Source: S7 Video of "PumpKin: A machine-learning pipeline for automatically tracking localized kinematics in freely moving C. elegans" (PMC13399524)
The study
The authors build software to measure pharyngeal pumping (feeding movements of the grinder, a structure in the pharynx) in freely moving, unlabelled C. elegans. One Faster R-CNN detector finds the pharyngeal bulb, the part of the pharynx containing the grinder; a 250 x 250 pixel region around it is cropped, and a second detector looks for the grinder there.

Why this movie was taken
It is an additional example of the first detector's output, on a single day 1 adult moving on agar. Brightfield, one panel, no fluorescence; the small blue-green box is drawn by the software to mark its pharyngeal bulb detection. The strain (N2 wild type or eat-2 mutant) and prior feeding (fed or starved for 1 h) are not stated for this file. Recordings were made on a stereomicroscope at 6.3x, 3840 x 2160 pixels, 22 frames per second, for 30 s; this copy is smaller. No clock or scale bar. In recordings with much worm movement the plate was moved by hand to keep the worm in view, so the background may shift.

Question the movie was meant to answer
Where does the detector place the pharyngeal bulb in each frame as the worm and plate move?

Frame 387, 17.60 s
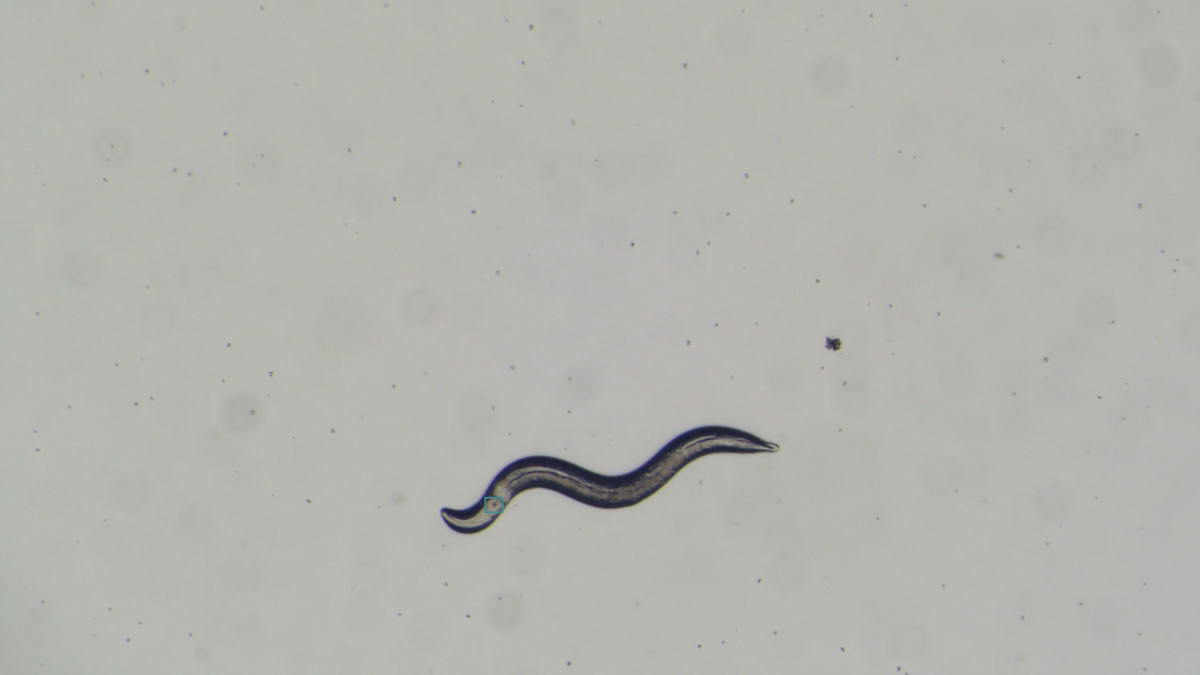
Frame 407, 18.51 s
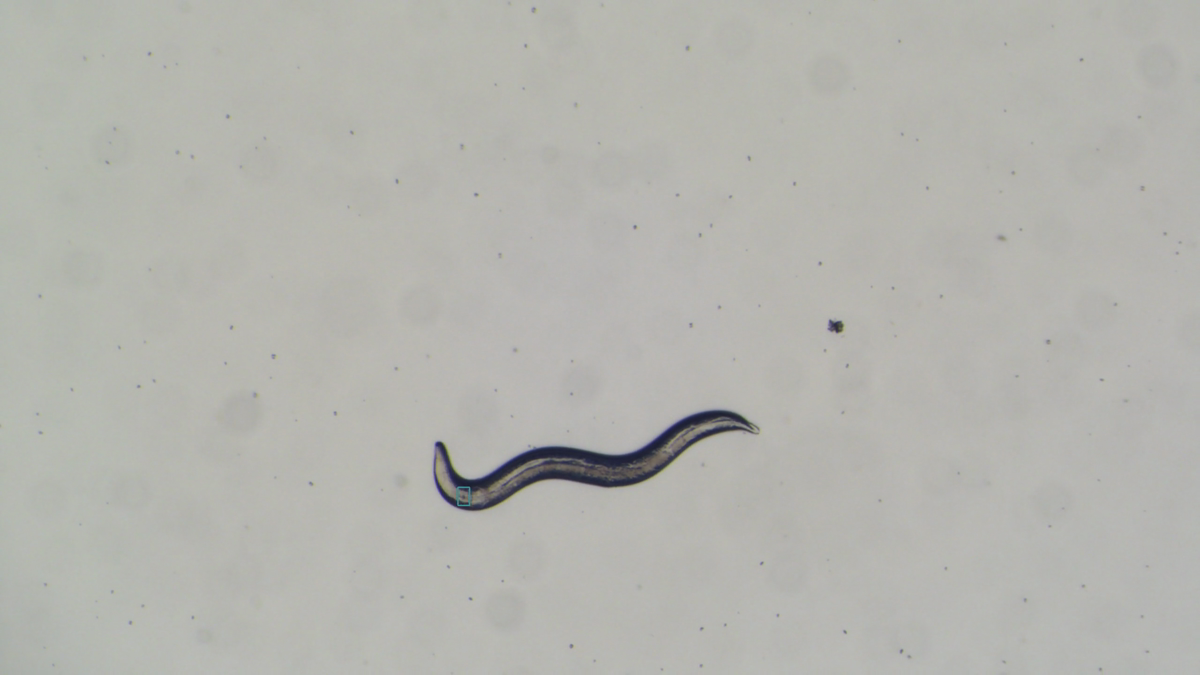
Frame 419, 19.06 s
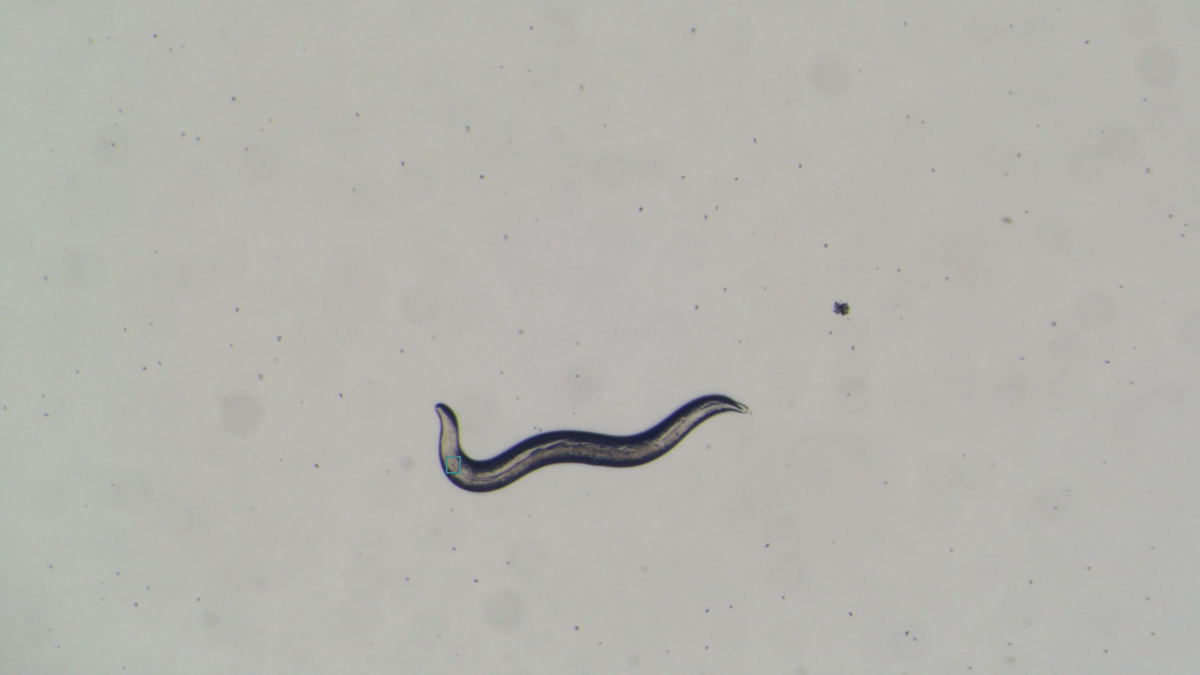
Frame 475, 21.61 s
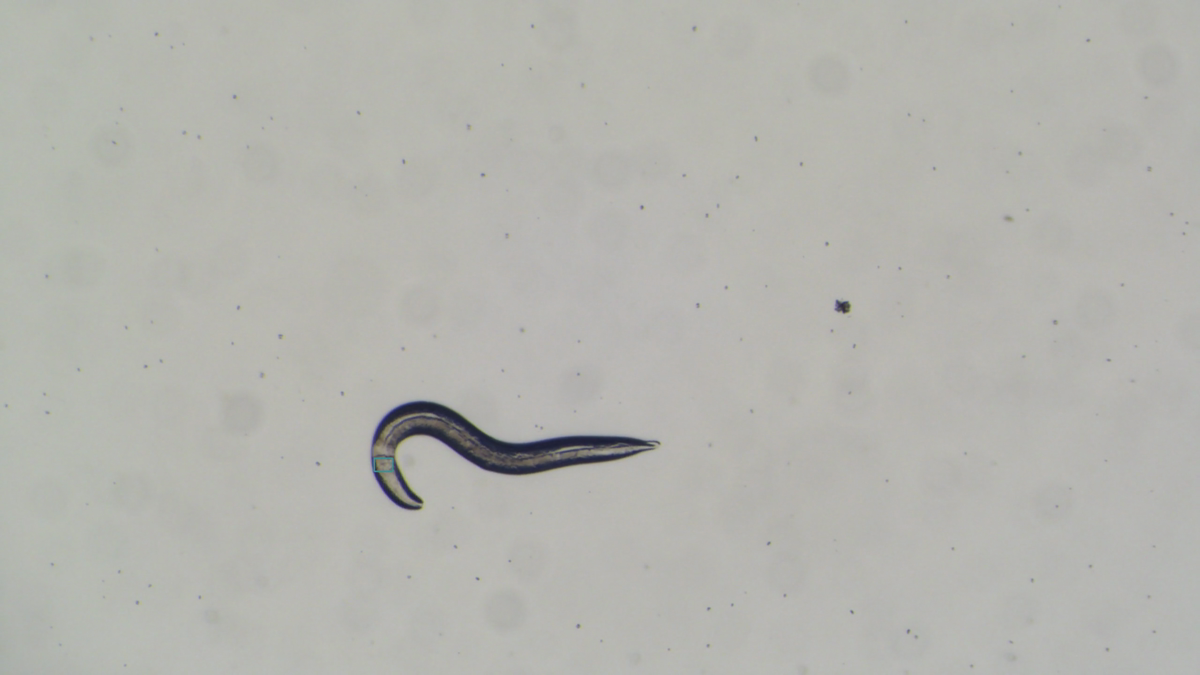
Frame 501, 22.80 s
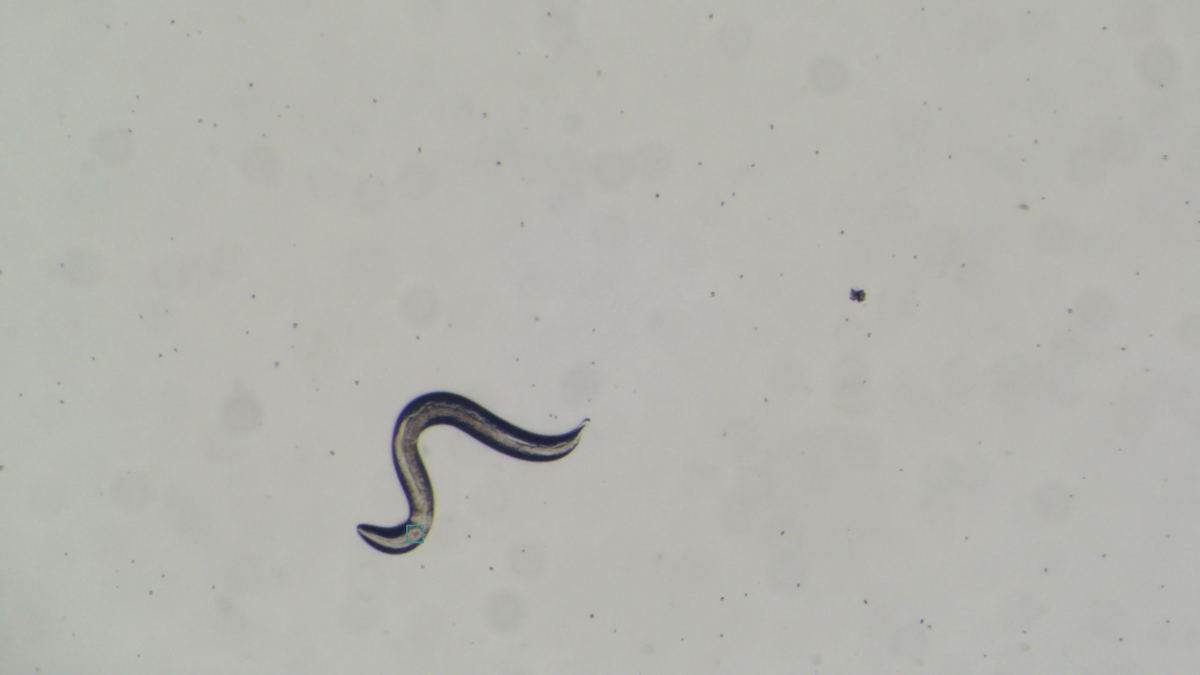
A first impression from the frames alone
Two crawling pauses coincide with hand movement of the plate, so the tracking procedure may act as a mechanical stimulus. Seen: the dark agar particle is displaced between 16.28 and 17.14 s, and again from before 22.80 s to 23.71 s with its fastest shift around 23.07-23.25 s. The worm pauses at 16.46-17.01 s and 23.07-23.25 s. A smaller plate shift between 2.46 and 3.37 s also overlaps the loss of thrust after 3.05 s. Known: C. elegans senses plate vibration through touch receptor neurons and may pause or reverse. Inference: moving the plate may perturb locomotion and perhaps pumping. It cannot explain every stop, because the slip at 4.6-5.0 s, the main reversal from 7.1 s and the pause at 25.6-27.5 s occur on a still plate, and the first plate shift (0-0.8 s) accompanies forward movement.

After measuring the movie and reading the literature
No clear sign that plate nudges stop worm
Two brief stops by one crawling worm overlap with the plate being nudged by hand, but one starts no later than the nudge, the other is a 0.2 s backward slip, and pauses are not reliably commoner after nudges in the two recordings tested, which are too short to rule out an occasional response.

First, what could not be tested: no controlled pushes, touch-defective worms or pump counts exist in these files, so cause is open. What can be asked is whether the stops follow the plate moves.

A worm crawling on agar was followed by sliding its dish by hand. Worms back up when a dish is tapped, so disturbance is plausible. I measured dish motion from agar specks and worm motion from gut texture. The specks move rigidly, and a second measure that needs no registration agrees at r=0.98.

The overlap is real, but neither event shows the proposed order clearly. At 16.3 s the worm loses two thirds of its speed in a step where the dish moves 0.36 px, at the upper end of still-plate jitter. Clear motion comes one step later and the main push when the worm has stopped. At 23 s the worm does not pause: it crawls through 0.4 s of pushing, slips back for 0.2 s, and crawls forward again with the dish still moving at 0.67 body lengths per second.

Counts mostly fit chance. Of 7 backing episodes, 2 start with the dish moving, which it does 25% of the time. The worm is slow 33% of the time with the dish moving and 35% with it still; slow onsets follow a bout within a second in 4 of 14 cases, against 2.9 expected. In S5, 10 of 13 pushes above 0.5 body lengths per second, including the fastest, pass without a stop. S9 was inspected without a test and shows crawling through dish motion.

Several measurements point the other way. Three of the still-plate backings belong to one long backing phase; of 4 isolated slips, 2 occur with the dish moving. Speed dips with pushes at 0.82 and 14.6-14.8 s. The loosest speed cut gives p=0.03-0.06, while eight stricter settings give p of 0.38 or more. All 4 stops in S5 follow dish motion, though 82-97% would by chance. A small or occasional response, or an effect of unseen hand contact, therefore remains possible.

The paper states that plates were moved by hand and treats this as image motion; I found no behavioural test in the passages read or in Figs 2, 4 and 5. Responses to taps, vibration and touch are established. My verdict, for these two agar worms only: spontaneous pausing that overlaps with handling is likeliest, at about 70%. It is a fair caution for the method, not a finding.

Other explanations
1) Plate moves act as a tap-like stimulus (about 20% for the 23 s slip, about 5% for pause 1). For: taps cause backing; slip 0.46 s after bout start and 0.1-0.2 s after the speed-up at 22.80 s; dips at 0.82 and 14.8 s. Against: slip at 4.8 s on a still plate, forward crawling resumes near peak plate speed, 10 of 13 fast S5 peaks without a stop. Hand contact before visible motion cannot be excluded, and could precede pause 1.
2) Registration or rolling-shutter artefact (about 3%). Against: shear at most 0.4 px per 100 rows; registration-free measure shows the slip (-0.20, -0.19).
3) Operator reacts to the worm (about 30% that it adds to overlap). For: worm-first correlations. Against: does not explain why the worm stops; never tested directly.
4) A small real slowing below the power of one 30 s movie: six bouts in S7 and 4 onsets in S5 cannot exclude it, and the loosest threshold leans this way.

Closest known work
Nearest, opened: PMC3750945 (passages). A tap to the side of the dish makes worms crawl back briefly, through touch neurons and interneurons. Same: whole-dish mechanical stimulus and backing. Differs: controlled taps, not slow hand pushes. PMC6025516 (passages): plate vibration (1 kHz, 630 Hz) evokes reversals; cites ALM sensitivity peaking near 725 Hz, far above the visible push, though video cannot record vibration. PMC10973875 (passages): touch reduces pumping; direct tail touch, not plate motion. PMC3724933 (passages): stage re-centring timed between images; passages returned discuss no effect on the worm. PMC7660079 and PMC10586805: openings only. What is left as new: only whether hand-sliding a plate for tracking disturbs the worm; no paper on this found in five relevant searches, and this movie does not establish it.

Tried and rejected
Single-particle registration with fractional midline speed: worm length flickered and midlines failed near 29.4 s; replaced by dot voting plus gut texture. Rolling shutter tested and rejected. Circular shifts, cross-correlation and threshold sweep: no robust plate-then-pause effect, but the loosest speed cut gave p=0.03-0.06. Head straightening as mechanism for slips: backing frames average -154 deg/s unbending vs +8 otherwise, overall correlation only 0.17, so not claimed. Pumping not scored; grinder crops viewed only near 23 s and in scattered frames. S9 used with caution. An earlier draft called all still-plate backings the same as the 23 s slip; three belong to a longer backing phase, so that was narrowed.

